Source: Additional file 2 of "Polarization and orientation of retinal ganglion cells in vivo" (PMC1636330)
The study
The authors use 4D (time-lapse confocal) microscopy of retinas in live zebrafish embryos to study how newborn retinal ganglion cells (RGCs) become polarized and form their processes, and compare this with RGCs in culture and in mutants with disturbed neuroepithelial polarity.

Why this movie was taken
It is part of the basic description of RGC differentiation in the normal retina. A wild-type embryo was injected with ath5:gap-gfp plasmid DNA, so scattered cells of the RGC lineage carry membrane-targeted GFP (shown in grey) and single cell outlines can be followed. One panel; dashed lines labelled Apical and Basal mark the two sides of the retinal neuroepithelium. Two cells are numbered 1 and 2; arrowheads (tips of cell processes) and an asterisk were added by the authors. Images are normally maximum projections of confocal stacks with 1 µm steps. Recording starts at 32 hours after fertilization; the printed clock (hours:minutes:seconds) runs from 0 to 37:30:00, about 10 min per frame. Scale bar 10 µm.

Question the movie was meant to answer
How do the shape, position and processes of individual RGCs change as they differentiate in the living retina?

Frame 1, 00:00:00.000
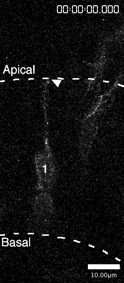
The zebrafish retina at 32 hours is still largely a neuroepithelium, here about 50 µm thick, whose progenitors span from the apical surface, next to the pigment epithelium, to the basal lamina on the vitreal side. In other work, progenitors divide apically, and newborn RGCs carry their somata basally while still attached to the apical surface; they later withdraw that attachment, send an axon along the basal surface toward the optic nerve head, and grow dendrites apically into the forming inner plexiform layer. Ath5 (atoh7) is the transcription factor RGCs require, so its promoter marks cells entering this lineage, although some ath5-expressing cells adopt other fates. Membrane-tethered GFP in scattered cells reveals whether axon and dendrites develop from the inherited apical-basal polarity or arise anew.

Cell 1 still has a neuroepithelial form: its thin apical process reaches the apical surface at the arrowhead, while its spindle-shaped soma lies in the basal half. A broad, fainter profile directly beneath it could be its basal end or an overlapping cell. No axon or dendrite is visible. Its weak GFP probably reflects recent promoter activation. Fainter neighbours also have elongated profiles with apically directed processes, but cell 2 is not yet labelled, and whether any of these cells has finished dividing cannot be judged here.

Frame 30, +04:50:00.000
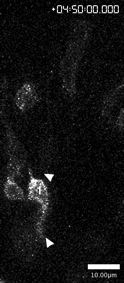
Cell 1 has given up its attachment to the apical surface and made a distinct basal process, so it is now leaving the neuroepithelial form and becoming a neuron. For about two hours its apical process still reached the apical surface while the soma sank about 10 µm basally. The tip then dropped about 22 µm in 50 minutes, roughly 26 µm per hour, sprang back about 5 µm at 03:00-03:10, and by 03:40 had been drawn almost into the soma; only a short stub remains. Release of apical junctions followed by actomyosin contraction probably drives this, while the brief regrowth shows that the tip can still protrude; neither junctions nor myosin are labelled.

Between 04:10 and 04:50 a process about 11 µm long becomes clear on the basal side, its tip near the original basal boundary. It is probably the early axon, which fits inherited polarity. The fainter profile first seen beneath cell 1 resolves by 01:10 into a neighbour with its own apical process, so it gives little evidence of an inherited basal process; very faint membrane farther basally could still be one. The soma has meanwhile shifted slightly apically. Membrane GFP has brightened, consistent with continued ath5-driven expression. The neighbour also sits basally, now visibly separate.

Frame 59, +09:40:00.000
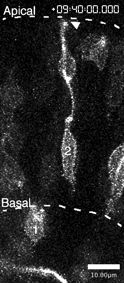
Cell 1 now turns its basal process into an axon that navigates along the retina's inner surface. By 06:30 the tip had bent sideways and advanced at about 7 µm per hour, so the earlier reading of it as the axon is strengthened; it then leaves view. A brighter axon, probably from another RGC, passes beneath in the same direction, its broad front leaving a thin shaft, so both presumably follow cues toward the optic nerve head. Cell 1's soma settles roughly 10 µm basally. A fine apical protrusion appears near 08:50 but is not clear now, so it is not yet a dendrite. The drawn basal line, now above cell 1, probably fits cell 2's depth in the curved retina.

Cell 2 begins the same programme: its soma drops roughly 12 µm between 07:10 and 07:50, pauses, then descends further while its apical process stays attached and a thin basal tail tapers out by 09:30. A second soma beside that process jumps about 11 µm apically near 08:50, as progenitor nuclei do before mitosis (PMC2791877); kinship is unknown. Next to them a labelled cell rounds up near the apical surface at 09:10, and by 09:30 a bright membrane septum cuts it in two. The ath5 promoter is therefore already active in a dividing progenitor.

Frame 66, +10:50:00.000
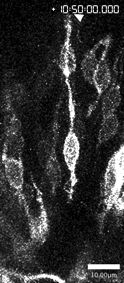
Cell 2 is renewing its basal process before releasing its apical attachment. Its soma holds its depth while the thin tail seen earlier shortens by 10:00, when a fine filopodium reaches sideways, and by 10:30 a sturdier basal process has formed. It is now about 9 µm long, with short side protrusions and a ragged tip, resembling an exploring growth cone. Actin-driven protrusion followed by microtubule entry probably builds it; in other work newborn RGCs re-extend a basal process that is committed as the axon once it touches laminin at the basal surface (PMC3087191). Cell 1's basal process became clear only after its apical process had retracted, whereas cell 2's grows first, so detachment is not a strict prerequisite for basal outgrowth. The apical process still reaches the surface, although the second soma overlaps it.

Cell 1 sends out a thin apical process by 10:00, shortens it by 10:20, then extends it again, to over 10 µm. This recurrence makes an early dendrite more likely, but its persistence is unproven. The two daughters of the recent apical division stay pressed together along a bright shared membrane and send a thin process basally. Many cells brighten together through the interval, which may reflect imaging conditions as much as promoter activity.

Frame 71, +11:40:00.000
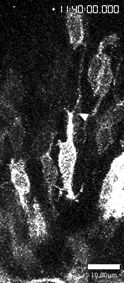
Cell 2 has now released its apical attachment and is reeling in the process, passing the same transition as cell 1 but faster. Its tip drops about 29 µm in the 40 minutes after 11:00, roughly 43 µm per hour, quickest at first and slowing from about 9 to 4 µm per 10 minutes. The shrinking process thickens as its membrane gathers, as expected if actomyosin contraction pulls it in after junctions are lost, though neither is labelled.

The basal tip hardly advances. The soma sinks about 3 µm and broadens into the basal process, while filopodia appear and vanish between successive time points; the young axon is probably still sampling direction.

The second soma is a separate cell: it moves about 10 µm apically, trailing a thin basal process, as a progenitor approaching mitosis might. Cell 1's apical process shortens again after 11:20, so it is not yet a stable dendrite.

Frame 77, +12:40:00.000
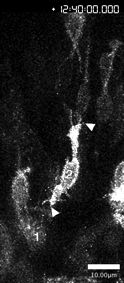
Cell 2 has moved from withdrawing its apical process to reshaping itself into a young RGC. The apical tip drops about 6 µm by 12:10, then rebounds a few micrometres and roughly holds, leaving a swollen, filopodia-bearing stump. So retraction ends in a dynamic process; whether this stump becomes the dendrite is not yet known.

Basal outgrowth is not steady. The soma sinks roughly 4 µm, and until 12:20 it fills the narrow basal process, leaving a blunt foot with filopodia probing both sides. From 12:30 the foot narrows again and leans toward cell 1, its tip ending about 6 µm sideways but only about 2 µm deeper. The earlier basal process was therefore partly transient, and this turn looks like the first committed direction, probably as filopodia on one side are stabilised by basal guidance cues.

Cell 1's short apical process keeps a ragged tip until about 12:20, then cannot be resolved as the whole image dims, so its dendrite remains unproven.

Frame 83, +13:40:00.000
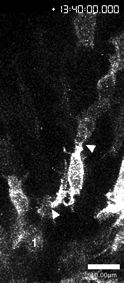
Cell 2 resumes withdrawing its apical process while its basal process keeps exploring, so the hold seen earlier was a pause, not the end of retraction. The apical tip stays up until about 13:00, then falls roughly 8 µm in 40 minutes, much slower than the initial recoil. Only a short, filopodia-bearing stump remains, probably because continuing contraction and membrane uptake outpace protrusion; a dendrite has not been established.

The soma first shifts about 3 µm apically, exposing a distinct basal process, then settles back. The process keeps its lean toward cell 1, but its main tip barely advances despite filopodia reaching several micrometres sideways and apically. By 13:40 its base is bent and looped, so the direction is being held while the process is still remodelled.

The faint cell directly apical to cell 2 also withdraws its apical process, by roughly 12 µm between 12:50 and 13:20, gathering bright membrane at the shrinking tip; it is probably another newborn neuron detaching. The bright neighbour on cell 2's other side spreads a broad foot toward it, while cell 1's axon and dendrite remain unresolved.

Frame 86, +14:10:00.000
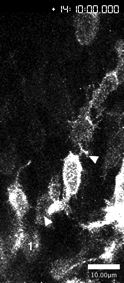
Cell 2 is consolidating its basal process into one stout, sideways-directed shaft while absorbing the last of its apical process. The looped base disappears by 13:50 and membrane gathers in a thick, ruffled process leaning toward cell 1. Its tip ends only 1-2 µm deeper, so this is consolidation more than elongation. A filopodium about 9 µm long points apically at 13:50, is thinner at 14:00 and then gone, whereas the lean persists. That favours a selected axon direction, probably through microtubule entry and local stabilisation of actin protrusions. Apically, the stump becomes a fine looped, then hooked thread above a rounded soma, which looks like remnant withdrawal rather than dendrite growth.

The bright neighbour's broad foot tapers into an axon-like process that advances about 5 µm toward cell 2, mostly after 13:50. The cell just apical to cell 1 regrows a curved apical process to roughly 8 µm. Deeper, a thin shaft trails a broad front, probably another RGC axon heading the same way.

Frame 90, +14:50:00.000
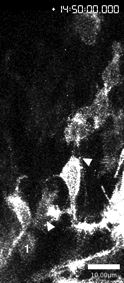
Cell 2 forks its basal foot, sending a thin second branch straight toward the basal side while the sideways process persists. The lean toward cell 1 holds throughout, and the authors' tip arrowhead stays on it. By 14:40 the soma tapers and a thin, straight branch drops 3-5 µm below the fork; by 14:50 it is more distinct, while the sideways process ends in a bright, ruffled lobe on a thin neck. That lobe holds far more membrane than the branch and looks like a growth cone, so the deeper branch is probably a side branch testing a second direction. Its tip meets the neighbour's advancing axon-like process in projection, so contact could have drawn it out, but overlap in depth is not excluded.

Apically, cell 2 throws out filopodia up to about 8 µm long at 14:30, but they are gone or much shorter by 14:50, so no dendrite is established. The faint cell apical to it also extends and withdraws filopodia.

The cell just apical to cell 1 now has a clear basal shaft, axon-like, while its curved apical process persists. In the deep layer, a thicker shaft suggests another axon following the earlier one.

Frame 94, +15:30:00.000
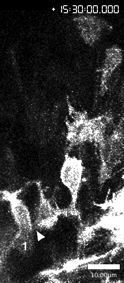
Cell 2 keeps feeding its outgrowth into the sideways process. The deeper branch stays thin and varies in length, reaching the neighbour's process in projection but not thickening. The sideways lobe persists as a broad, ruffled growth cone, advances about 4 µm toward cell 1 and slightly basally, and by 15:30 its thin neck has become a sturdier bridge to the shaft. A fainter soma with fine apical processes overlaps the lobe, so not all of that fan-shaped outline is cell 2's. Microtubules and membrane are probably reinforcing the bridge, leaving the deeper branch as a possible losing side branch.

The neighbour's axon-like process stops advancing toward cell 2 and turns basally from about 15:10, its broad front spreading toward the deep axons, so it is probably responding to basal cues rather than guiding cell 2.

Apically, cell 2 keeps only short, changing filopodia on a rounded soma, so it still has no dendrite. The faint cell above it separates from its more apical neighbour and bristles with filopodia; a basally directed process on its far side may be its own.

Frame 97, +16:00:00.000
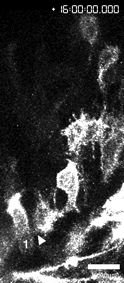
Cell 2 now drops its deeper branch and feeds its soma into the shaft of the sideways process, which strengthens the previous reading of that process as the leading axon candidate. The deeper branch is a 2-3 µm spike at 15:40, barely visible at 15:50 and a short spur by 16:00. From 15:50 the shaft roughly doubles in width as the soma sinks 1-2 µm, probably because the cell body is being pulled or pushed basally. The ruffled growth cone gains little ground. Cell 2's apical pole keeps only short protrusions and tapers to a point, so it still has no dendrite.

The bright neighbour sends straight filopodia of 7-9 µm toward cell 2, changing direction between time points and gone by 16:00; they look exploratory. Its broad front meanwhile continues about 4 µm basally, nearing the deep axons, as expected if basal cues dominate.

The cell just apical to cell 1 loses its curved apical process and ends blunt, so that was not a stable dendrite. The faint cell above cell 2 extends radiating filopodia, then shortens them.

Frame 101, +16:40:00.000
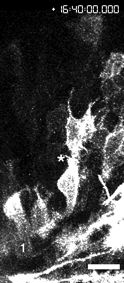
Cell 2 now restarts protrusion at its apical pole, which may be the beginning of a dendrite but is not yet a stable one. From 16:10 the pole spreads into short filopodia, and by 16:40 it tapers into a thick neck with a fine side branch. It meets the cell above in projection, so its tip is uncertain. Membrane and actin are probably being redirected there.

Cell 2's basal side simplifies: the deeper spur is gone by 16:10, the shaft stays tapered, and the sideways process gains about 2 µm before its tip is lost among neighbours. The soma overlapping the growth cone now stands out by its thin, persistent apical process, and cell 2's sideways process runs as a brighter band along that soma's base. The authors' tip arrowhead is last drawn at 16:10, so the axon's further path cannot be followed here.

The cell above trades radiating filopodia for an elongated body with apical processes near 9 µm. The bright neighbour's front spreads toward the deep axons, while its longest filopodium, curved toward cell 2, appears only at 16:30.

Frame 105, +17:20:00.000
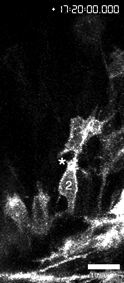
Cell 2 keeps renewing protrusions at its apical pole while its basal outgrowth makes no visible advance. Its neck thins between 16:50 and 17:10, but short filopodia keep sprouting sideways there, leaving a tuft with side branches a few micrometres long. Repeated protrusion at one site suggests a local actin domain, a plausible dendrite precursor, though contact with the cells above still hides its extent. Basally, the shaft straightens and hardly deepens, while its sideways link shows only as a faint thread. The whole image, background included, drops to about half its brightness between 17:10 and 17:20, so that fading does not show that the sideways process has been lost.

The bright neighbour extends its front about 5 µm alongside the deep axons, probably following them or shared basal cues, as its filopodia toward cell 2 come and go.

Beyond cell 2, another cell extends a thin, axon-like basal process roughly 10 µm, mostly by 17:00. The cell above trades its long apical processes for short filopodia.

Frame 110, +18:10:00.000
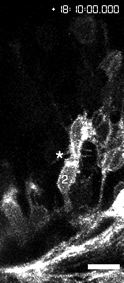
Cell 2 makes no net basal advance over these 50 minutes while it keeps remodelling its apical pole. Its soma ends about 2 µm more apical, but neighbours shift similarly, so tissue movement may account for that. The basal shaft stays short, ending in a small bulb at 18:00. A thin sideways thread persists to 18:00, though it is barely traceable at 18:10.

Apically, fine side filopodia change length and direction; one curves about 6 µm toward a neighbouring cell at 17:50, then disappears. By 18:10 the neck has become a broad, bright contact with the cell above, so the repeated protrusion still does not establish a dendrite.

The cell beside it toward cell 1 narrows apically, leaving a slender process with a bright tip, another dendrite candidate. Beyond cell 2, the thin axon-like process persists. The bright neighbour's front joins the deep axons and merges into a compact bundle, probably by fasciculation.

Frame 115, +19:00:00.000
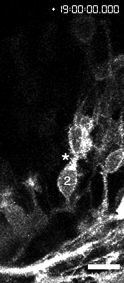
Cell 2 is drawing its apical contact into a more defined process, while its basal outgrowth still makes no net advance. The soma becomes teardrop-shaped, and the broad contact narrows from about 18:30 into a bright neck 3-5 µm long. Its persistence strengthens a dendrite-precursor reading, but the tip still meets the cell above in projection and cannot be assigned. Basally, the short shaft ends in fine branches by 19:00, including the sideways thread, so that thread's near-disappearance was not loss. Cell 2 is probably still exploring.

Beyond cell 2, the cell with the thin basal process thickens that shaft and its base, mainly after 18:30, where it meets the broad front above the deep axons. This could be an axon consolidating, but migrating amacrine precursors are also bipolar (PMC4529032), so the process does not settle the cell's identity; whether the front is its own growth cone is unclear in this overlap.

The cell between cells 1 and 2 keeps its slender apical process, whose bright tip becomes a small filopodial tuft, making it the stronger dendrite candidate. The cell above cell 2 renews fine apical processes by 19:00.

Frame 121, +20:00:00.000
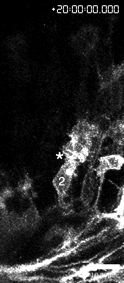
The neuron beyond cell 2 thins its basal process and does not visibly follow the deep RGC axons. At 19:10 its shaft overlaps the broad front, but from 19:30 it ends short of it, beside the bright neighbour's foot, while the front carries on along the bundle and has moved roughly 8 µm by 20:00. The front is therefore probably the growth cone of another cell, perhaps the bright neighbour's, although overlap still limits certainty. What the thinning process will become is open: an axon, or a basal process that is being given up.

Cell 2 remains slow basally. Its soma narrows, and from 19:40 its apical neck thickens and merges with the cell above, so the dendrite-precursor reading persists but its tip stays unassigned. Its basal end changes from a fine-branched shaft into a blunt, looped foot, still without a clear axon.

The cell above shortens its apical processes into a filopodial tuft. A faint spindle-shaped cell becomes distinct beside cell 2, through either reporter expression or movement into view.

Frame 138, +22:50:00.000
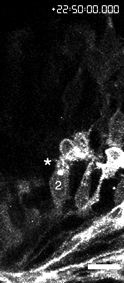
The cells around cell 2 are sorting into layers, and their protrusions meet in a shared zone that is probably the nascent inner plexiform layer. Apically, the bristling mass pulls in its radiating filopodia after about 21:20 and resolves into two rounded profiles by 22:50, with membrane concentrated on their basal side. They may be amacrine cells: in other work most of these switch on ath5 before their last division, drop their apical process, and pass through a multipolar phase before settling beside this layer (PMC4529032). The cell above cell 2 has withdrawn its apical process and bristled in that order.

Cell 2 keeps a bright spot at its apical pole while fine sideways filopodia come and go there. By 22:50 a short tuft persists, now a strong dendrite candidate. The faint spindle-shaped cell beside it brightens, settles basally and acquires a tapered apical process reaching the same level. Neither shows a clear axon.

The neuron beyond them keeps its basal process, but from 21:00 its foot turns toward their bases, apart from the deep axons, so it is not joining that bundle. The unassigned front advances roughly 10 µm by 21:00, then leaves or fades.

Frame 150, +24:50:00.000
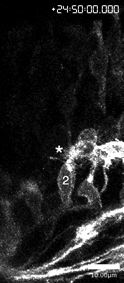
Cell 2 and its spindle-shaped neighbour are now building dendrites, strengthening the case for a nascent inner plexiform layer. Cell 2's apical tuft persists and broadens into the bright zone beneath the rounded cells, although a sideways filopodium about 4 µm long may be only exploratory. The neighbour draws its neck into a stalk about 6 µm long with bright membrane at its base, clearest from 24:10. Local membrane delivery and actin growth probably sustain both processes.

Basally, the neighbour's soma tapers and by 24:30 hooks toward cell 2. A thin link joins their feet, probably an axon from one of them, but ownership is unclear.

The bright neuron beyond thins its basal process and withdraws the tip by roughly 5 µm, while its soma flattens along the plexiform zone and sprouts short filopodia. That does not look like a growing axon: it may be an amacrine cell losing a transient basal process. Amacrine cells bound for the ganglion cell layer are known to flatten their basal side at this stage (PMC4529032). In the deep bundle, a bright swelling stays put from 23:10, perhaps a paused growth cone.

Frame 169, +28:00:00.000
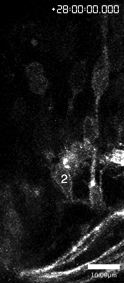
Cell 2 and its neighbour keep and extend their apical processes, supporting the reading of these as dendrites. Cell 2's bright knot persists beneath a granular, fan-like zone, probably fine branches and other cells' neurites, while sideways filopodia lengthen around 26:20 and shrink. The neighbour loses its basal hook, and its stalk reaches roughly 10 µm by 28:00 with the bright base retained. The faint link between their feet persists without clear axon growth. The bright, possible amacrine cell extends an arm across the plexiform zone at 25:20, then withdraws it by 27:00.

Labelled progenitors are dividing apically. One rounds up at the apical side by 25:30, elongates from 26:10, and by 27:20 two stacked soma outlines share a membrane. A second cell rounds at 27:20-27:50 about 10 µm deeper, leaving a bright membrane spot above it, and by 28:00 is pinched into two lobes, so it is in cytokinesis away from the apical surface. In other work horizontal cell precursors, some of them ath5-derived, divide this way (PMC4529032), but this cell's fate is unknown.

The deep bundle's swelling stretches and disperses by 25:50, consistent with a paused growth cone resuming movement.

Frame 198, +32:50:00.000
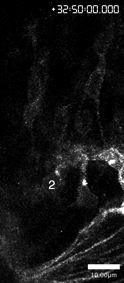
The dendrites of cell 2 and its neighbour are joining a narrower, more continuous inner plexiform layer. The neighbour's stalk stops lengthening at about 8-10 µm, while its top bends sideways into the neurite band by 29:40 and stays linked in projection to the possible amacrine cell's arbor. Its bright base persists as the soma broadens into a wedge, suggesting a lasting dendrite base, perhaps a membrane-trafficking site near the centrosome, which stays apical in RGCs until this layer forms (PMC3087191). Cell 2 keeps its apical bright spot, but its outline fades; dimmer signal limits what can be said about its basal side.

The link between their feet is lost by 29:40, so it no longer supports an axon for either cell. The possible amacrine cell's fine basal filopodia, clear from 28:50 to 30:20, mostly disappear as its arbor follows the plexiform zone, which supports that identity.

Apically, the pinched cell completes its division: a bright septum separates two stacked daughters from 28:10, and by 29:30 the upper one has a thin process toward the apical side. A fainter cell at similar depth rounds up and is cut by a septum at 28:40. A third, bipolar cell's basal process thins toward the plexiform zone. Below, an axon brightens and beads at 29:40, then dims, perhaps as a growth cone passes.

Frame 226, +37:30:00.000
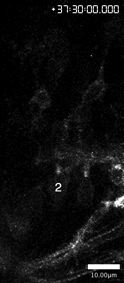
Cell 2 and its neighbour now sit close beneath the inner plexiform layer, each with a lasting apical dendrite base. The neighbour's stalk shortens from about 8 to 4-5 µm, mostly by 33:40, as its wedge-shaped soma becomes oval. Its bright base survives, so the soma has probably been drawn up or repacked rather than lost its dendrite. From 33:10 a third soma emerges beneath the bright patch of the possible amacrine arbor, distinct by 34:20, while the soma outline formerly on the apical side is no longer seen. The patch is probably this cell's dendrite base. It may be the same amacrine cell moving through the layer, as displaced amacrine cells do (PMC4529032), or a separate cell sliding into view. Neither cell 2 nor the neighbour shows an axon.

The neurite band flattens and dims. Falling ath5 expression, plasmid dilution or bleaching could explain the dimming.

Apically, one soma becomes compact about 18 µm from the plexiform layer, and its thin basal process, clear at 34:20-35:10, fades. Another keeps processes both ways, suggesting later-differentiating ath5-lineage neurons. A fainter cell above them rounds up at 34:20-34:50, but its outcome is too dim to read. In the deep bundle, a bright swelling shifts about 6 µm along the axons between 35:10 and 36:00, then stalls, perhaps a growth cone following the pioneers.

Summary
Newborn retinal ganglion cells (RGCs) start with neuroepithelial polarity, give up their apical attachment, and build an axon basally and dendrites apically. Cell 1 reached the apical surface until about 02:00, withdrew its apical process by 03:40 and showed a distinct basal process by 04:50. This bent along the inner retina by 06:30, as expected of an axon. Cell 2 had a thin basal tail by 09:30 and renewed it at 10:30 while still attached apically, then detached and retracted quickly between 11:00 and 11:40. From 12:30 its basal process turned sideways and kept that course to 16:10, with a transient second branch around 14:40-15:50, while deeper axons gathered into a bundle. Cell 2 kept protruding at its apical pole, and by 22:50-24:50 a lasting tuft there met neighbouring processes in a nascent inner plexiform layer, a flatter band by 37:30. Around them, ath5-labelled progenitors divided at 09:30 and again at 25:30-28:50. Apical retraction probably uses actomyosin contraction, and basal turning probably uses guidance cues; neither was labelled.

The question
The movie answers this partly. It clearly shows the inherited apical-basal axis being reused: processes reach apically at 00:00, basal outgrowth appears at 04:50 and 10:30-12:40, and dendrite bases lie at the plexiform layer at 22:50-37:30. Somata shift basally, and the final dendrite follows retraction and repeated, transient protrusion; the original apical process does not simply persist. A basal process can grow before detachment, as in cell 2, although whether it is already the axon then is not labelled. The authors' arrowhead follows cell 2's sideways process from 12:30 to 16:10; its tip is then lost among neighbours, so an axon leaving the projected volume remains possible. Cell 1's dendrite is unproven.

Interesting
1. Apical retraction has a fast first phase, then rebounds or stalls. Cell 1 fell at about 26 µm per hour for 50 minutes and cell 2 at about 43 µm per hour for 40 minutes; a cell in the authors' Par3-GFP movie fell at about 32 and then hovered for hours. Stored tension released at detachment could explain this. I am confident of the phases, less so of any difference between cells, and unsure of the cause. Laser-cut the apical process, inhibit myosin II, and image myosin and N-cadherin reporters.

2. A bright membrane spot stayed at the dendrite bases of cell 2 and its neighbour, from about 23:00 to 37:30 even as GFP dimmed. It could be a trafficking site near the centrosome, which stays apical in RGCs until the plexiform layer forms (PMC3087191), or tightly folded membrane. I am confident it persists, unsure of its nature. Co-label Golgi, centrosome, recycling endosomes and F-actin.

3. Labelled cells divided at 09:30 and about 26:00 near the apical surface, and at 28:00-28:20 and 28:40 well below it. I am confident of these divisions, because rounding is followed by a septum or two outlines, but not of the identities. The deeper ones could be horizontal cell precursors, which divide away from the apical surface (PMC4529032), or other late progenitors. Co-express histone-RFP with ptf1a and vsx1 reporters and follow the daughters.

